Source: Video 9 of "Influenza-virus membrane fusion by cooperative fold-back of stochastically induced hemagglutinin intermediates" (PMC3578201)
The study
The authors film individual influenza virions on a supported planar lipid bilayer in a flow cell, normally while the buffer is made acidic, to study how the viral hemagglutinin (HA) drives membrane fusion. No cells are present.

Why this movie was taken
It is a neutral-pH recording, with constant pH 7.4 buffer flow and no pH drop, starting about 3 min after virus attachment. Virions carry wild-type X31 HA in an otherwise A/Udorn/72 background. They are labelled with the lipophilic dye R18 at a quenching concentration; R18 brightens if it is diluted into the target membrane. The bilayer contains the sialic-acid receptor GD1a and carries fluorescein-labelled streptavidin as a pH indicator. Both dyes are excited together and recorded on one camera, so there is a single grey panel. The illuminated area is about 160 µm across; 23°C. Playback is 10× actual rate; the exact frame interval is not given (0.5–2 s exposures in the study). No label identifies the large bright object.

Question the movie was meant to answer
How do bilayer-attached virions behave, in position and brightness, under buffer flow at neutral pH?

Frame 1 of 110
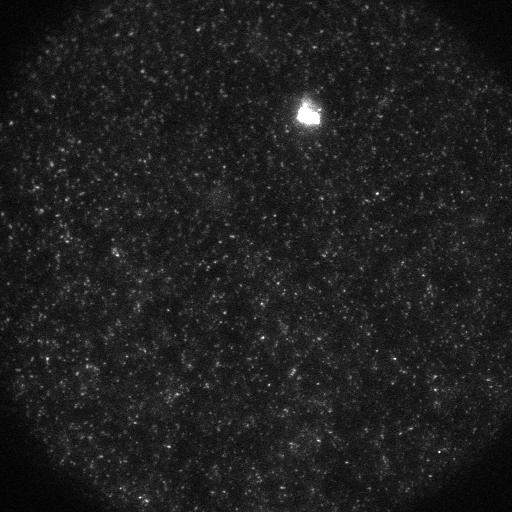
Influenza virions here sit on a supported bilayer that stands in for an endosomal target membrane, held by HA heads binding the sialic acid of GD1a. Each HA-sialic acid bond is weak and short-lived in other work, so stable attachment needs many at once. HA is both the receptor binder and the fusion machine. At low pH its receptor-binding heads separate, and HA2 extends, inserts its fusion peptide into the target membrane and folds back to draw the two membranes together. At pH 7.4 that rearrangement should stay locked, so this recording tests what virions do under flow without the trigger: whether they stay, roll, slide or detach, and whether any R18 escapes.

At this starting point the virions appear docked and unfused. Roughly a thousand small, mostly dim and separate spots cover the bilayer, as expected for particles with self-quenched R18. A faint diffuse patch with no bright core lies near the field centre, probably dye that entered the bilayer from some particle before the recording began. The diffuse background probably includes fluorescein on the bilayer. One saturated body, roughly 6 to 7 µm across, is far too large for a single virion; it may be a virus aggregate or dye-rich lipid debris, and its glow alone is not evidence of fusion. One frame cannot show whether the virions are mobile.

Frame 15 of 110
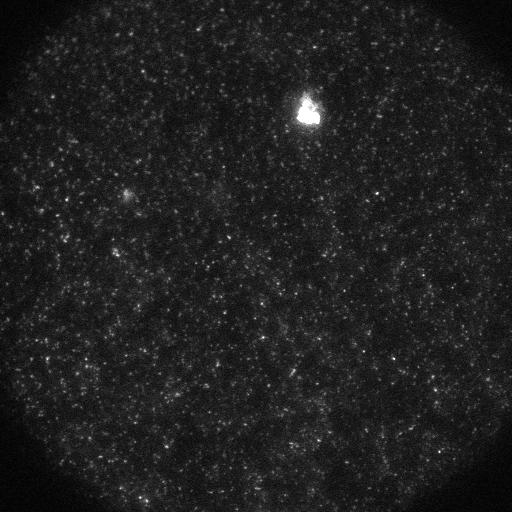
Most virions stay docked, but the buffer flow already pulls a minority of them along the bilayer. About 4% of the trackable particles shift by at least 0.7 µm in this interval, almost all in one common direction that is presumably downstream, and one bright particle slides about 6 µm. They keep their brightness and shed no halo, so this looks like sliding or rolling of unfused virions: bonds break upstream and form downstream while enough others hold. In other work, exchange of HA-receptor bonds, aided by NA, lets virions with HA from the same 1968 lineage creep over receptor-coated glass (PMC5366856). The stationary majority only flickers, as expected if neutral-pH HA stays locked.

One site behaves differently. A point brightens over about three frames where only a faint blur stood before, then dims into a fuzzy patch about 4 µm wide. This looks like R18 dequenching and then diffusing into the bilayer. A rare virion may have hemifused without acid, or a dye-carrying lipid particle may have merged; lipid mixing alone does not show that a fusion pore opened. The faint patch near the field centre barely changes, so its dye is not being washed off by the flow.

The large body remains anchored at its base while its upper part brightens and changes shape, suggesting soft, loosely held material rather than a fusing virion.

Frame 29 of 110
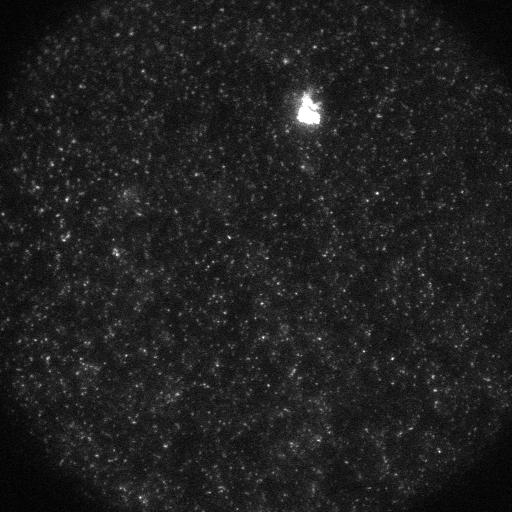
A second site now lights up, which suggests that rare lipid-mixing events continue at neutral pH while the great majority of virions stay docked with their R18 still quenched. About 14 µm from the large body, a compact bright point appears within one frame early in the interval. It then dims slowly but keeps a core, while a faint haze spreads mainly to one side, so only part of its dye may be entering the bilayer. Meanwhile the first patch grows fainter and wider without being carried off in the direction of the sliding virions. Dye released into the buffer would be swept away, so this dye probably lies in the membrane, thinning by lateral diffusion, with some bleaching possible.

Flow keeps moving a few percent of the virions the same way as before. The bright slider speeds up to about 1 µm per frame and covers roughly 12 µm, without a halo. Motion therefore does not by itself release dye.

Another point has just lit up on the opposite side of the large body, but its fate is not yet visible. Virions that hemifuse without acid, or stray dye-rich lipid particles landing and merging, could both explain these events.

The large body keeps its base fixed while a side lobe brightens, again suggesting soft material.

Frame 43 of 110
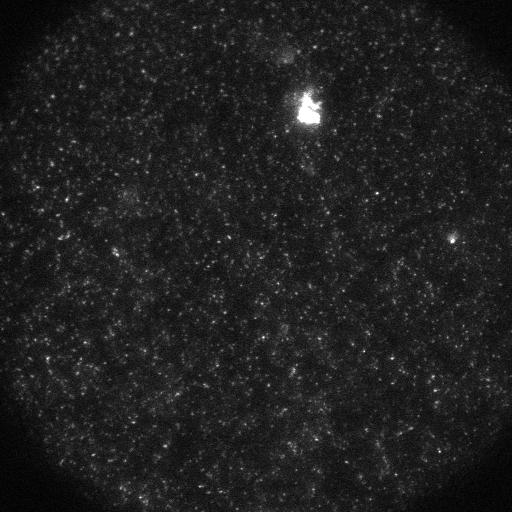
The point whose fate was open at the last note has now spread, making a third site where dye seems to enter the bilayer. It gives way gradually to a fuzzy patch about 5 µm wide, with a dim compact spot still inside, as expected if R18 dequenches and diffuses laterally. The remaining spot could be a hemifused virion that keeps some dye, or simply a neighbour.

A fourth event starts late, roughly 50 µm from the large body. A bright point appears within one frame where no distinct spot stood, and within a frame or two it has gained a halo. Its distance argues against dye leaking through the membrane from the large body, although flow could still carry lipid particles there.

The two older patches stay close to where they formed as faint haze, again placing their dye in the membrane. Most recognizable virions hold position with little change in brightness, and about 4% creep downstream. One bright spot vanishes between two consecutive frames as a similar one appears about 11 µm downstream and stays there. That is probably one virion that lost all its bonds and was caught again, though two different particles cannot be excluded. HA thus behaves as locked for fusion while its receptor bonds remain exchangeable. The large body's frayed upper part shifts slightly over a fixed base.

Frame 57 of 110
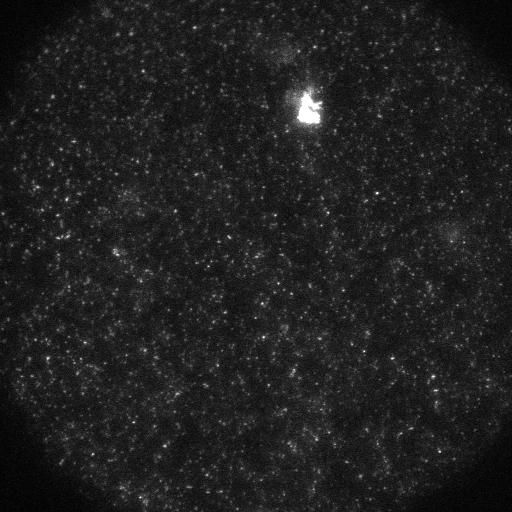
The fourth site completes the same sequence as the others, with dye entering the bilayer and thinning out in it. Its bright core loses most of its intensity early in the interval, then fades more slowly while the halo widens into a faint patch about 7 µm across, leaving no distinct bright core. Fast then slowing dilution around a centre that shifts by no more than about 1 µm fits R18 diffusing in two dimensions within the membrane, with some bleaching possible.

The third patch has also lost the compact spot inside it. That spot was therefore probably the source particle, draining its remaining dye or coming off the bilayer, rather than a stably docked neighbour.

I see no convincing new release event. Most virions stay put, while about 3% keep creeping downstream in stop-and-go fashion. The bright slider followed from the start holds still for much of the interval and then moves on. Such pauses suggest that a sliding virion can gather enough HA-GD1a bonds to stop without fusing, and lose them again. The large body stays anchored while its cleft becomes sharper and the haze on its downstream flank slowly brightens, so its loose material may be spreading with the flow.

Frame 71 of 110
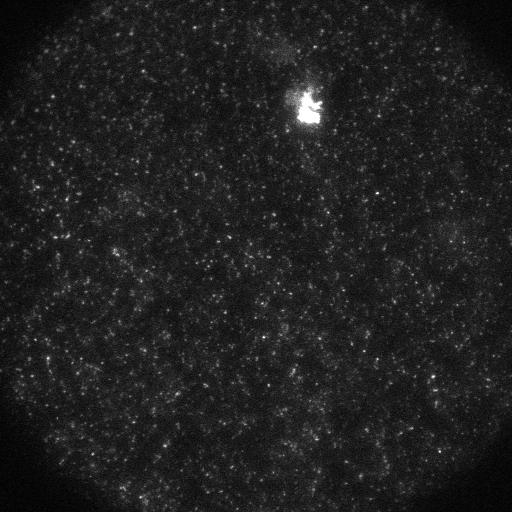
Virion motion is the clearest activity here, and lipid mixing is nearly quiet. One bright virion, steady for the first half of the interval, becomes a faint streak for a frame and then stops about 4 µm downstream with its brightness restored. The streak and matching brightness indicate one virion whose HA-GD1a bonds let go and re-formed after a short, fast slide. It gains no dye halo, so this is relocation rather than fusion. About 3% of the trackable virions shift by at least 0.7 µm, nearly all in the same direction, so the jump is an abrupt example of a general downstream creep. The long-travelled bright slider disappears early in the interval, probably by detaching, since it leaves no patch. Most virions still stay docked.

The only sign of new release is weak. About 18 µm from the fourth patch, a dim point brightens over two or three frames and leaves a barely visible haze, probably a small dose of R18 entering the bilayer. The fourth patch thins to a faint haze over the same place, and the patch beside the large body becomes fainter and less defined. Slow fading after fast early dilution fits R18 spreading further through the bilayer, with bleaching probably adding to the loss.

The large body's base stays anchored while its upper part narrows slightly.

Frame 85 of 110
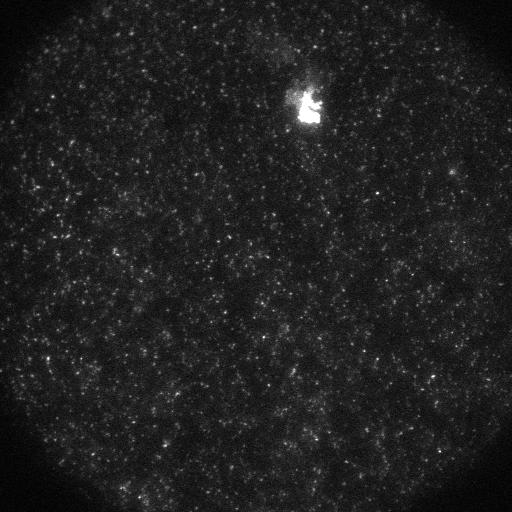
Lipid mixing has not stopped at pH 7.4: the site that gave a weak pulse in the last interval now releases dye strongly, just at the end of this one. It lies about 18 µm from the fourth site and 42 µm from the large body. Its earlier point had faded out, so no distinct spot stood there just before a bright point flashed up and gained a soft halo by the next frame. The halo suggests that R18 is dequenching as it enters the bilayer, but the dye has not yet been seen to thin out. A virion hemifusing without acid or a dye-rich lipid particle merging both remain possible. A second event at one place hints that something there favours release, such as a cluster of particles or a defect in the bilayer.

The fourth patch persists as barely visible haze in the same place, so its dye remains in the membrane rather than moving with the flow. Most recognizable virions stay docked and change only by flicker, while a few percent creep downstream. One bright virion that had barely moved since the start slides about 3.5 µm over several frames and stops again, and another covers roughly 9 µm in jumps. Long attachment therefore does not fix a virion permanently at neutral pH. The large body stays anchored, with haze still building on its downstream flank.

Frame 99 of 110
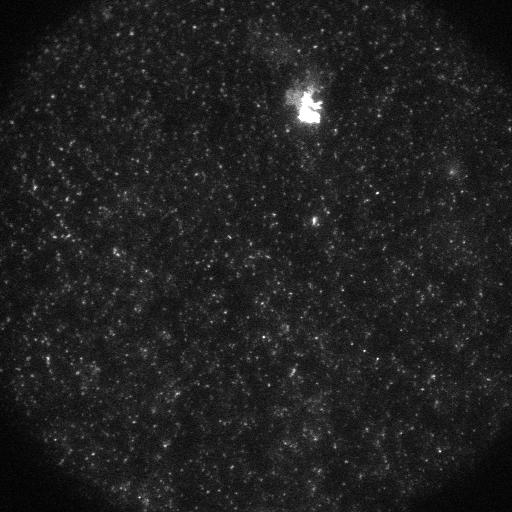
The fifth site delivers dye to the bilayer again. The bright pulse seen at the last note thins as expected for R18 diffusing in the membrane: the core dims quickly and only faint haze remains by mid-interval. Late on, a bright core with a halo reappears at essentially the same place, and the core is already softening by the end. Bleaching and diffusion cannot restore brightness, so new dye must have appeared or dequenched there. Counting the weak pulse before these two, the place has now released dye three times. A docked particle may release in steps, close neighbours may hemifuse in turn, or a bilayer defect may favour merging of particles that land there.

A sixth bright, slightly elongated object appears at the very end, about 30 µm from the large body. Its halo is only beginning, so it could be a dequenching virion or a newly landed particle or clump starting to merge.

Most virions stay docked and quenched, so even with this late activity, lipid mixing remains the exception at pH 7.4. Downstream creep continues in about 2% of the trackable virions, fewer than at the start. One that had advanced in jumps moves about 5 µm more and then stops, perhaps because it has gathered more HA-GD1a bonds or met denser receptor. The large body stays anchored.

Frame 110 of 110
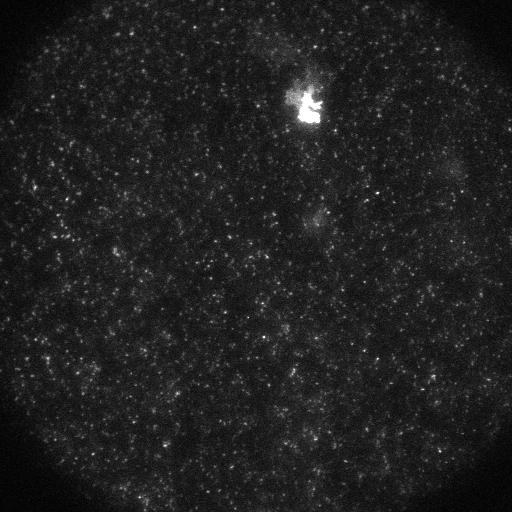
The sixth object now empties its dye into the bilayer, settling the question left open at the last note. A halo forms while its core is still bright. The core then collapses within several frames, leaving a hazy patch roughly 8 µm wide that thins more slowly around nearly the same centre. R18 dequenching and diffusing in the membrane explains this better than a particle merely landing or washing away. Its elongated, bright start could mean a clump or two adjacent particles with a large dye load, so this need not be one virion hemifusing.

The fifth site's latest pulse also loses its core and fades to haze, so that dye probably entered the membrane too.

Most virions end the recording docked and dim, and only about 1% of the trackable ones still slide by 0.7 µm or more in this short interval. Sliding has become rarer, perhaps because bonds accumulate with time and because loosely held particles have already left or stopped. HA appears to stay largely locked at pH 7.4. The half-dozen release sites among about a thousand particles form a low background of lipid mixing, whose source and any pore opening remain unresolved. The large body stays anchored, with a clear haze along its downstream flank.

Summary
Influenza virions dock when many weak HA–sialic acid bonds form at once, here with GD1a in a supported bilayer. Acid normally triggers HA to refold and merge the membranes. At pH 7.4 HA should stay locked, leaving virions docked with quenched R18. Most virions did this from frame 1 to 110, probably about 2 min if the frame rate matches the companion acid recording (video 10).

A minority moved. Of 394 bright spots in frame 1, about 70% were still in place at the end, about 18% had slid by more than roughly 0.7 µm, nearly all in one direction, and the rest were lost or untraceable. Sliders paused, crept and jumped; the longest covered over 25 µm. Sliding grew rarer, from about 4% of tracked particles per 11 frames to about 1%.

Six sites released dye. They lit at about frames 12, 16, 28, 40, 67 and 98; the fifth began weakly and pulsed again at 84 and 96. At each, haze spread around or beside a bright point and stayed close to where it formed, as expected for R18 dequenching and diffusing in the bilayer. The large body stayed anchored while haze grew on its downstream flank.

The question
Under flow at neutral pH, most bilayer-attached virions hold position, but a substantial minority slide or hop along one axis, presumably downstream, and can stop and start again. Jumps are visible at frames 33–34 and 66–68. Sliders keep their dye. Stationary spots changed little, with median brightness about 10% lower at the end. There is no field-wide dequenching. In video 10, particles move the same way, and many more move when acid arrives. The same detector then finds over 200 local brightenings, against 15 here, of which eight are release pulses and the rest mostly moving virions.

The movie answers the question well: attachment is mobile for some virions, and dye stays quenched for nearly all. It cannot separate rolling from sliding. Fast movers and dim particles are undercounted, and R18 cannot show whether a rare release came from HA-driven hemifusion or lipid particles, or whether a pore opened.

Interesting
1. Sliding is stop-and-go. HA may swap receptor bonds while flow biases the direction; NA may help by cutting sialic acid, as it does for related virions on coated glass (PMC5366856). Surface-moving X31 on GD1a bilayers was also seen without flow, and rapid rebinding was favoured as the cause (PMC5047597). I am confident of the motion, not of NA's part. Varying flow, GD1a density and NA inhibition would test it.

2. Releases begin where little or no distinct spot stood before, whereas in video 10 the brightening sites more often held a visible spot beforehand. That favours newly arrived dye-rich particles, but very dim docked virions remain possible. I am confident of lipid mixing, not of the source. Virions with uncleaved HA, a fusion inhibitor, or HA-free labelled lipid particles would test HA's role; a second, non-lipid virion label would identify the particles.

3. The fifth site released dye three times in essentially the same place. This could be stepwise release, neighbouring virions, or a bilayer defect that favours merging. The repeat is fairly certain, its cause open. Faster imaging with lipid and content dyes, at lower virion density, could separate these.

4. A mottled haze on one flank of the large body brightens steadily through the whole movie, on the side toward which virions slide, while isolated patches fade. Flow may be drawing out a membrane sheet, or the body may feed dye into the bilayer; out-of-focus material is possible. I am sure of the growth, unsure of the cause. Photobleaching recovery and axial imaging could test it.

